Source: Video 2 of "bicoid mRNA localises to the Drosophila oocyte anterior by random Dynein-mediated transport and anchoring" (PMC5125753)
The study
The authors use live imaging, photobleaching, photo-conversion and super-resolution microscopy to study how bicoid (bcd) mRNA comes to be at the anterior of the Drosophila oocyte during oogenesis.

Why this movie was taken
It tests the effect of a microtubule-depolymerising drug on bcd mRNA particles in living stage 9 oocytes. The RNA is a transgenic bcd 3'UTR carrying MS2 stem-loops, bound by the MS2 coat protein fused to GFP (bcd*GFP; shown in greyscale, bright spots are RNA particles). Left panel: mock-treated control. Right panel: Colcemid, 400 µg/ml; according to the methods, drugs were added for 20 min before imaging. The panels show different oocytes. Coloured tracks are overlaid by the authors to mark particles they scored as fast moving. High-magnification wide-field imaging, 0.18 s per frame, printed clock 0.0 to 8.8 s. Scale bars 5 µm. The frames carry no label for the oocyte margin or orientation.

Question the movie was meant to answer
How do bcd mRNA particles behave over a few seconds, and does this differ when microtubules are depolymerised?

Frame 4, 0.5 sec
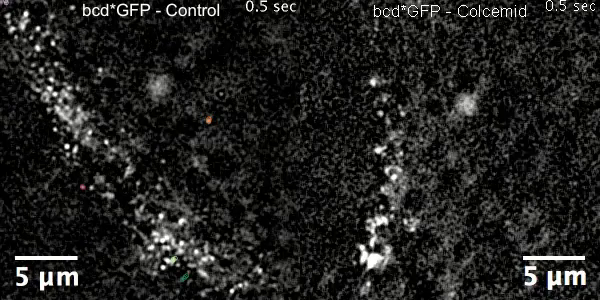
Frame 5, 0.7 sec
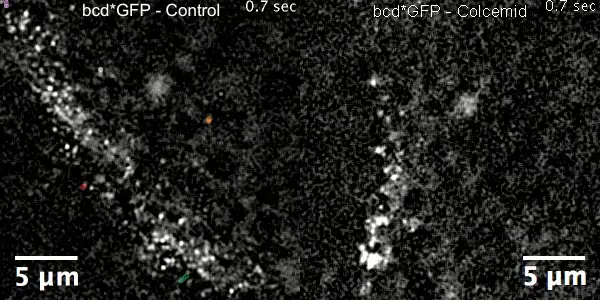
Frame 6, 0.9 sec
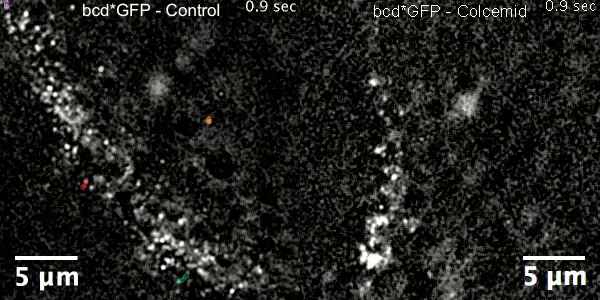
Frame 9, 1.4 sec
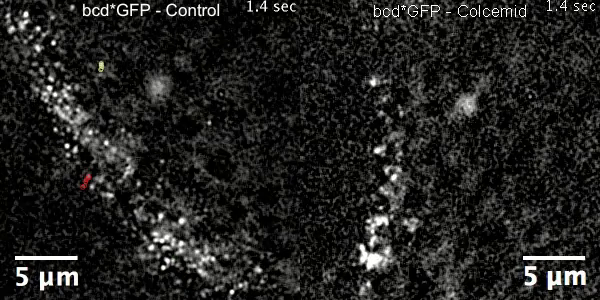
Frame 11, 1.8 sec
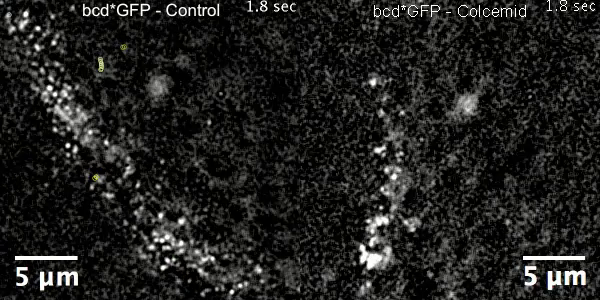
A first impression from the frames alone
One particle runs, halts for about four seconds, then runs again on a heading turned by roughly 25 degrees. Seen: the second track opens where the first ended, a spot is visible there throughout the halt, and the site is empty afterwards. The second path is clearly steeper than the first. Inference: the turn fits transfer to another microtubule, or a filament that moved, better than motors simply switching off and on along one fixed track. The halt would then be a reversible tether or a wait for a new filament, so a still particle at the band is not necessarily anchored for good.

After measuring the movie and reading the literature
An RNA particle stops, slips back, goes again
In a living fly egg cell, one bicoid RNA particle ran about a micrometre, stopped for about four seconds while slipping slightly backward, then ran on about another micrometre in nearly the same direction.

What cannot be tested comes first. Neither microtubules nor motors are visible, no census of halts or diffusion test was run, and the case rests on one particle here (1 of 8 kymographs inspected) and one in Video 1.

Near the anterior edge of a control oocyte, a faint bicoid RNA particle makes two fast runs with a long halt between them. The authors marked the runs as separate red and green tracks. A kymograph shows one unbroken trace and a tracker follows it throughout, though the spot is weak while moving. The halt site is empty before and after. None of the other 157 control spots, and none of 77 in one Colcemid oocyte, came and went like this. The particle ran 1.03 um at 1.19 um/s, halted about 4.3 s, ran 1.02 um at 0.71 um/s and stopped.

Two details of the first reading change. The turn is 12-15 degrees, not 25, and is not resolved at the halt; one gentle curve fits both runs as well as two lines. And the halt is not wholly still: in its last three seconds the particle creeps back 0.26 um at 0.10 um/s, the fastest of 86 cleanly tracked control spots. I chose that window after seeing the trace. The first part shows no creep, and over the whole halt the drift is only about the 95th percentile of static spots.

In Video 1 a bright particle runs, slips back 0.44 and 0.51 um around a six-second rest, and runs on about 33 degrees off its first heading. Its slips lie nearer the axis of the second run, which favours a change of track there. Its next halt shows no slip.

So the run-halt-run is seen; its cause is not. A continuous track with lapsed drive (about 0.5) and transfer to another filament (about 0.3) both remain open, as does filament movement.

The paper counts moving and static particles over five seconds and reports virtually no reversals. Its tracking takes each moving particle from first to last position, so a slow slip between runs might go unrecorded; that is inference. The figure of this experiment does not link the two runs.

The nearest opened work is dynein-driven RNA in vitro, which runs, pauses and continues. What is left as new is a slip back by two bcd particles in living oocytes. A still particle can leave, as single examples show, but 160 of 166 control spots persisted over the movie, so bulk anchoring is not challenged.

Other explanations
Probabilities overlap, since some rivals can be true together.
1. Transfer to a second microtubule (the reader's reading), about 0.3. For: 12-15 degree difference here, about 33 degrees in Video 1 with slips along the second axis. Against: no angle resolved at the halt, and one curve fits both runs. Untested: filaments unseen.
2. The filament moved or bent and carried the particle, about 0.2. For: slow, smooth creep. Against: nearby spots do not share it, though they need not be on that filament.
3. Opposing motor (kinesin), about 0.1. Against: 0.10 um/s is slow, and the authors find more and faster motion without kinesin.
4. Free or loosely held diffusion during the halt, about 0.15. For: the first part of the halt shows no creep and the whole-halt drift is only about p95 of static spots. Against: steady one-way drift over 16 frames. A diffusion test was not run.
5. Two particles swapped at the site, about 0.05. Against: no gap and no second arrival. For: the spot is faint while moving.
6. Drift, overlay or splice artefact, below 0.03. Against: panel drift 0.15 px or less, local drift mostly in x; frame differences even.

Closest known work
Nearest opened: PMC3985186 (Soundararajan and Bullock, passages read). Same: single dynein-driven localising fly RNA particles make several runs in one direction interrupted by short pauses. Differs: in vitro, a different RNA (h), purified microtubules. Left as new: a run-halt-run of one bcd particle in the living oocyte, with a slow slip back, in two particles.
PMC5125753 (source, opened): fast runs, 22% mobile per 5 s, 1.9% reversals; runs not joined across halts in the passages read.
PMC2585615 (oskar in the oocyte, opened, passages): no clear 180 degree reversal in more than 3000 tracks; cites Fusco et al. 2003 for RNA in COS cells switching between fast movement, diffusion and stationary phases.
PMC12937800 (vesicle pauses, opened, passages): pauses up to 80% of travel time, argued to be motor-engaged; mammalian vesicles, not RNA.
PMC4674899 (opening of abstract only): elastic tether stalls dynein cargo; a lead for recoil, not a test.
PMC3823658, PMC2980492 (opened by keyword): no relevant passage found.

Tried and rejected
A first path-linking run jumped to another spot after frame 30 because of my overlay correction; its halt and run-2 headings are discarded in favour of a check. Particle substitution: tested by kymograph, no gap found. Drift as the cause of the creep: tested on three neighbours and 86 control spots, not supported. Presence strings for other Video 1 tracks hint at more halts before or after runs, but neighbours contaminate them in denser areas, so they are not counted. The orange track in the main movie appears to end in a rest with no visible slip back in its kymograph, which is against slip-back as a general rule. A check failed on a missing module.

